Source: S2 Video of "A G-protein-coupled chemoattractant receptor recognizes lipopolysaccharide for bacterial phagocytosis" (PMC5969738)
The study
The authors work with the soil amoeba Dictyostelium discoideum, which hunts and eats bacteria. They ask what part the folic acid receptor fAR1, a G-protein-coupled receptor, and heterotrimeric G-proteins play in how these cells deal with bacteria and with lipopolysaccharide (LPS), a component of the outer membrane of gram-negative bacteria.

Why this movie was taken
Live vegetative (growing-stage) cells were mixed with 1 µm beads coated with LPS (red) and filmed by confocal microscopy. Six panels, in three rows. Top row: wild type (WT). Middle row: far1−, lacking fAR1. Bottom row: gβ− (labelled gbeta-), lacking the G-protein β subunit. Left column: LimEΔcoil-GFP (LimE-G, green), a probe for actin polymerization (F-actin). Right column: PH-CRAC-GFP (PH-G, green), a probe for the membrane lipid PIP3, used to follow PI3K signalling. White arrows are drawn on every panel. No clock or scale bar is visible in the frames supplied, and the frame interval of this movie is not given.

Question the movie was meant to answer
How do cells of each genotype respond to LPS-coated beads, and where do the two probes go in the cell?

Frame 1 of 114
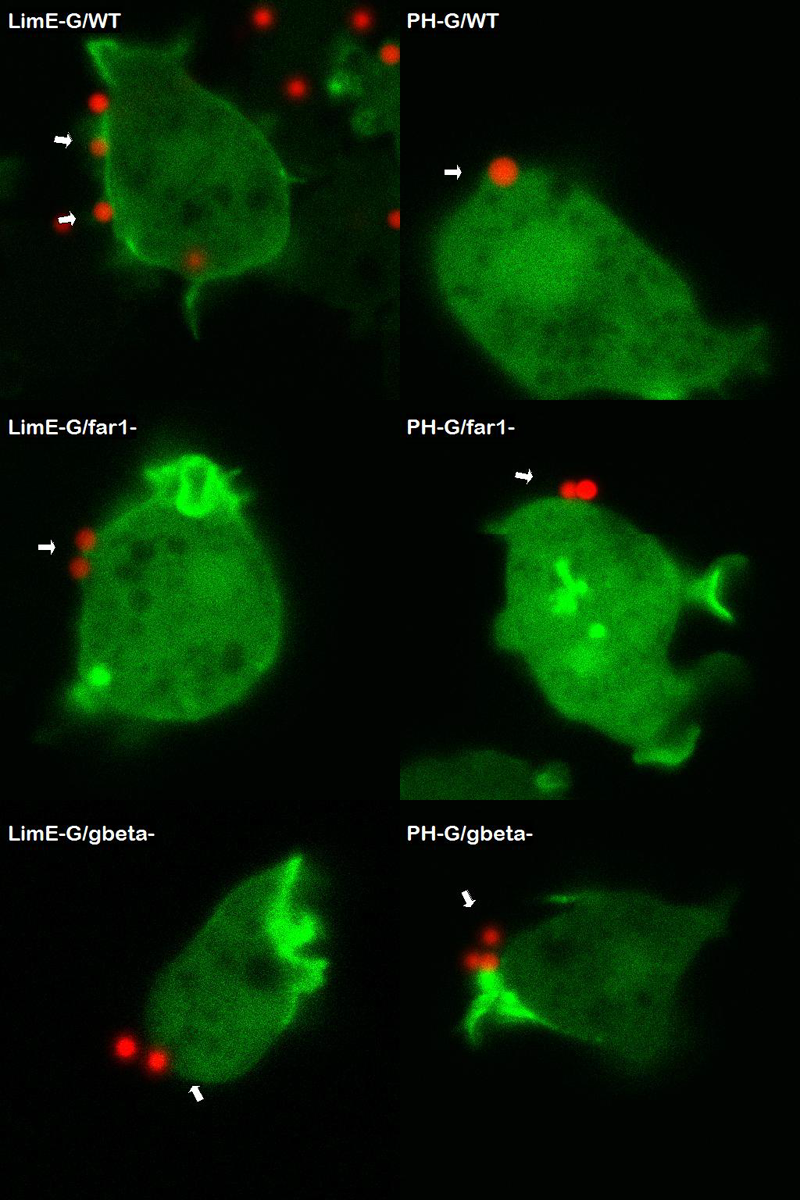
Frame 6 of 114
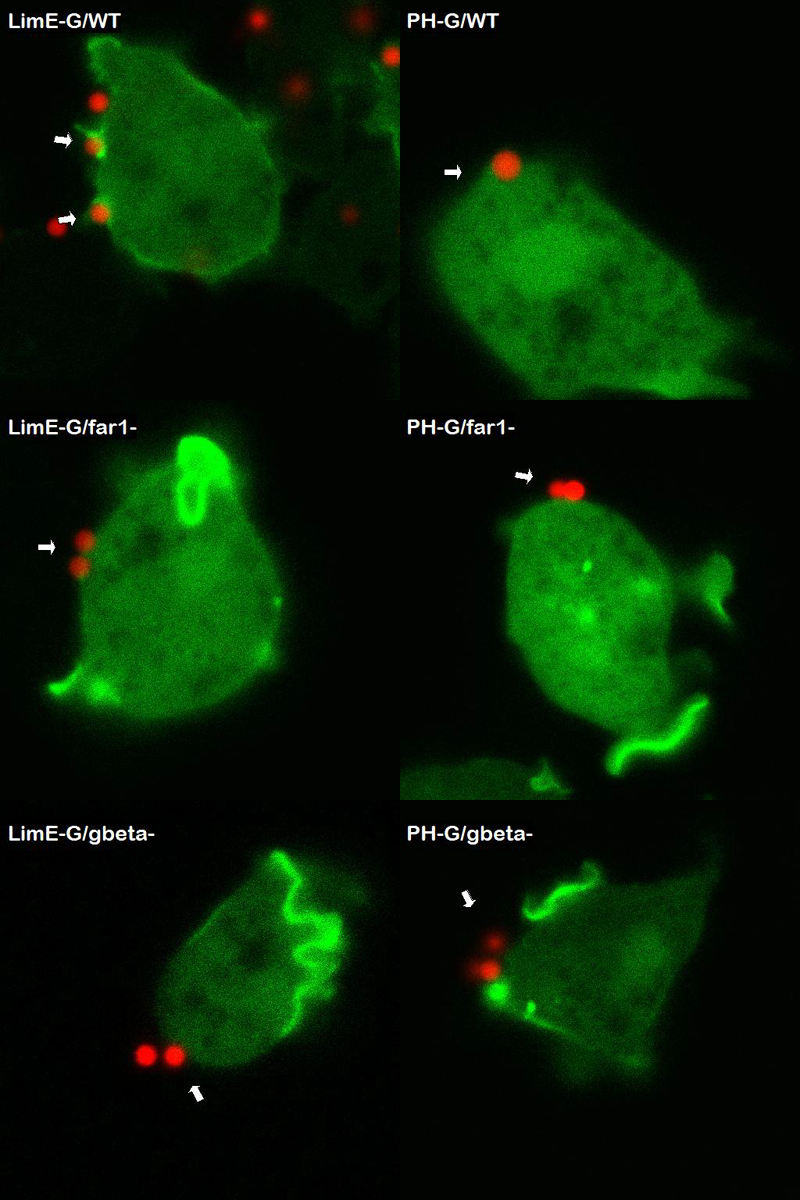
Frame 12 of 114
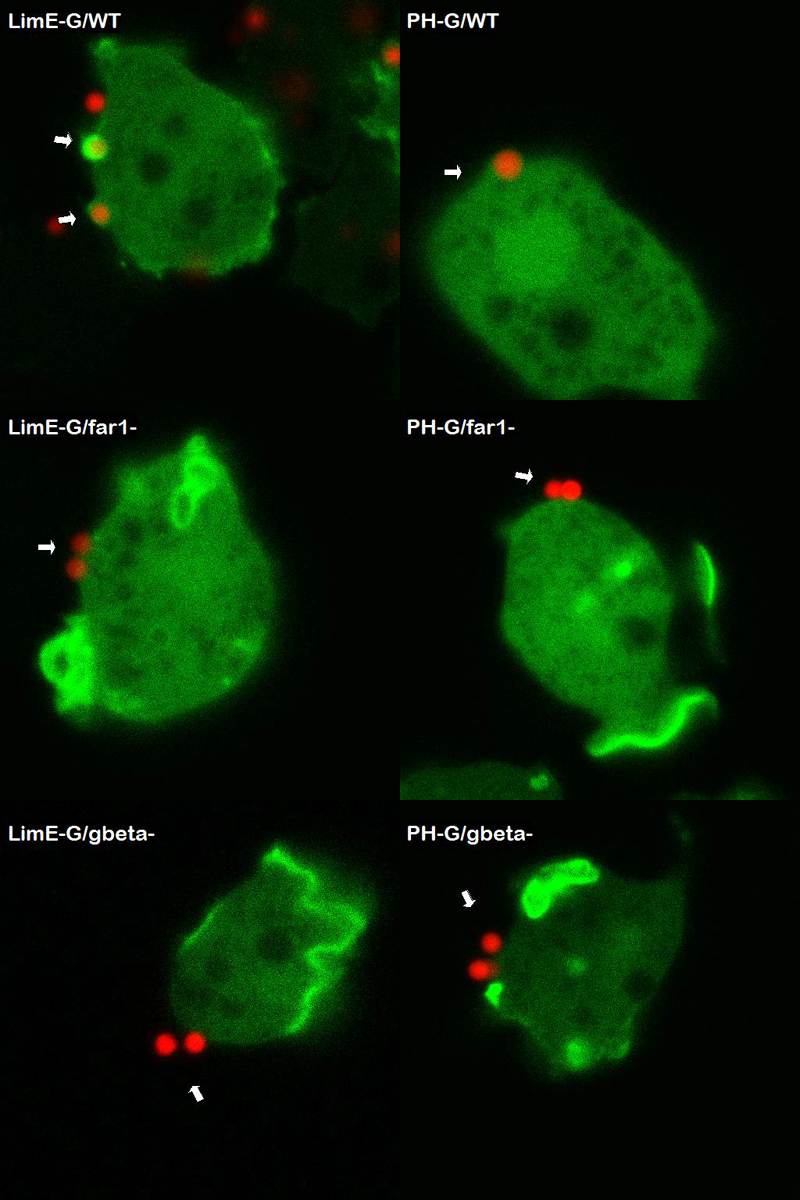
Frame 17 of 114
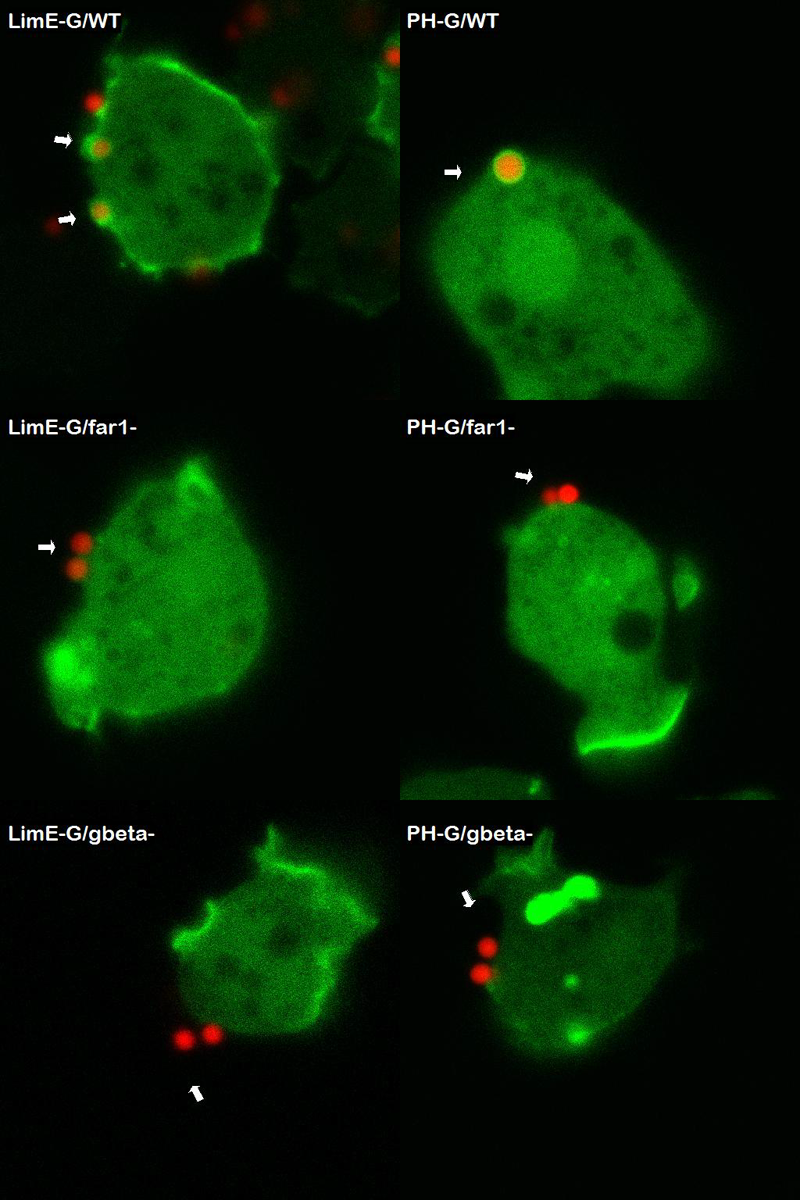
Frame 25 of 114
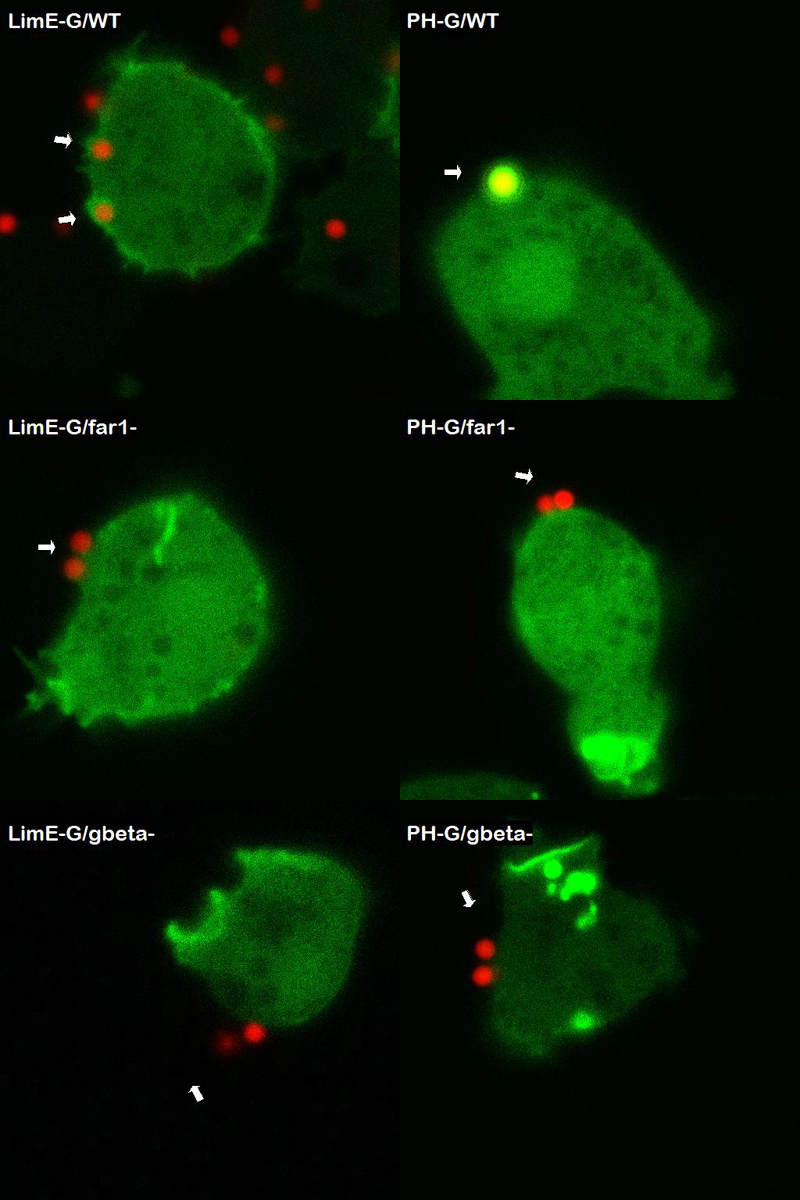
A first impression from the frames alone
Mutants that fail to engulf are strongly macropinocytic, while the wild-type cells show almost no large ruffles. Seen: neither wild-type cell forms a large ruffle or cup away from beads, and the PH cell has no PIP3 patch other than at its bead, even on the protrusion at frame 46. All four mutant cells repeatedly build large F-actin- or PIP3-rich ruffles, cups and internal bodies. Inference: besides failing to couple bead contact to actin, the mutants may have their shared Ras/PI3K/actin machinery tied up in macropinocytosis, or fAR1-Gβ signalling or phagocytosis may suppress macropinocytosis. It could also be cell choice, strain background or a short wild-type window (36 and 48 unique frames).

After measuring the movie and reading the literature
Mutant amoebas ruffle more, but wild-types ruffle too
In this movie four mutant amoebas that do not eat the coated beads make large drinking cups and two wild-type cells make almost none, but still pictures in the same paper show some wild-type cells with such cups, so six chosen cells cannot tell us that the mutation causes the difference.

What is missing comes first: no blinded count of cups, no fluid marker, no bead-free or non-engulfing wild-type clip and no rescue line is available. Cause is therefore untested.

Dictyostelium grown in liquid medium drinks by macropinocytosis: PIP3 patches ringed by F-actin rise as cups and close into vesicles. The first reader saw such cups in the mutants and almost none in wild type, and suggested that fAR1-Gb signalling restrains them or that the mutants' machinery is occupied.

The contrast is real in these six cells: 4 of 4 mutant cells, 0 of 2 wild-type cells. Off-bead area brighter than twice the cytosol averages, over 36 frames, 0.4% in LimE wild type against 1.9% in far1- and 5.2% in gb-; for PIP3, 0% against 0.4% and 8.7%. Wild-type bead sites light up, so the measure works. The mutant structures are recognisable ruffles, closing cups and rings.

It is weaker than it looks. Panels are looped, leaving 36 and 48 wild-type frames. The LimE far1- cell has windows as quiet as wild type; the PH far1- comparison is limited by saturation, and gb- is never that quiet. The PH wild-type cell is cut by the panel and has an edge patch in frames 1-7; the LimE wild-type cell and a neighbour show small ruffles.

The stills cut both ways. At LPS addition, without beads, some wild-type cells carry rings, cups or PIP3 bodies (S1B-C, S2C,E), so cups are within the wild-type repertoire. But S2D wild type shows none clearly, and my rough, unblinded totals are about 7 of 19 wild-type and 11 of 21 far1- cells. This does not settle the matter and leaves a modest mutant increase open.

That gb- cells make cups is known: a review says Dictyostelium macropinocytosis needs no receptor and occurs without Gb. Fig 3 shows the present cells' ruffles unplotted.

The "tied-up machinery" idea is poorly supported. The LimE far1- cell ignores attached beads in a quiet spell, far1- binds less LPS, and both mutants respond poorly to it. Axenic strains with enlarged macropinosomes take up bacterium-sized beads at about the wild-type rate.

I put about 70% on ordinary constitutive macropinocytosis plus cell choice and short clips, 20% on a true increase in the mutants, 7% on transient suppression by beads in wild type, and 3% on tied-up machinery. Counting cups and fluid uptake in unselected cells, with and without beads, would decide.

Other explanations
R1. Loss of fAR1-Gb signalling raises macropinocytosis (about 20%). For: 4 of 4 mutant cells, strongest in gb-; rough still counts lean the same way for far1- (about 11 of 21 v 7 of 19). Against: WT cups in stills; 6 cells; no fluid uptake; no rescue line filmed in this assay.
R2. LPS-bead engagement transiently turns macropinocytosis down in WT (about 7%). For: bead-free WT cells can have cups; the PH WT edge patch fades (frames 1-10) before the bead signal rises (about frame 13). Against: one event in one cropped cell; LimE WT keeps small ruffles while taking up beads; PH WT makes no cup after its bead signal falls (frames 40-47); no bead-free WT clip.
R3. Mutant machinery is tied up in macropinocytosis, so beads are not eaten (about 3%). Against: the LimE far1- cell (1 of 1 examined this way) also fails at attached beads in a quiet spell, frames 30-45; far1- binds less LPS, and LPS-triggered Ras, PIP3, actin and ERK2 responses are reduced or lost in far1- and gb- (Fig 1B-D; binding tested only in far1-). Developed far1- cells engulf cAMP beads (S3B), a different stage. Not tested directly.
R4. Display artefact alone. Against: ratios are normalised to cytosol, and closing cups and rings are real shapes. Saturation does limit PH far1-.

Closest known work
Nearest opened: PMC6304743 (review). Says Dictyostelium macropinocytosis needs no receptor stimulation and occurs in Gb-null mutants, and that limiting macropinocytosis improves folate chemotaxis. Same: cups without Gb. Differs: no WT/mutant amount compared, no far1-, no LPS beads. Left as new: only the untested possibility that the amount rises in far1- or gb-, or falls in WT on bead contact.
PMC7616836 (opened): the Ras/PIP3 circuit in cups is spontaneously active, no known external signal.
PMC4374526 (opened in passages): NF1 loss enlarges macropinosomes; axenic mutants take up bacterium-sized beads at a rate similar to wild types.
PMC5840232 (opened in passages): assay paper; no fAR1/Gb comparison in the passages read.
PMC9745196 (abstract only): C2GAP2 loss raises phagocytosis.
Not in the open collection: PMC2064439, PMC5897714, PMC2133004, PMC3926956. PMC4768320 (2016 folate receptor paper) was not opened. So absence of a prior report for far1- is weakly established.

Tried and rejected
1.6x cytosol threshold: picks up the PH-bright nucleus; 2x preferred, though limited by saturation in PH far1-.
Treating 114 frames as independent: rejected, panels are looped.
Display scaling as the whole explanation: rejected.
My first wording that the stills were decisive and the filmed WT cells unrepresentative: withdrawn, because S2D and the far1- stills lean the other way.
One plot failed in a check and was redone in a check.

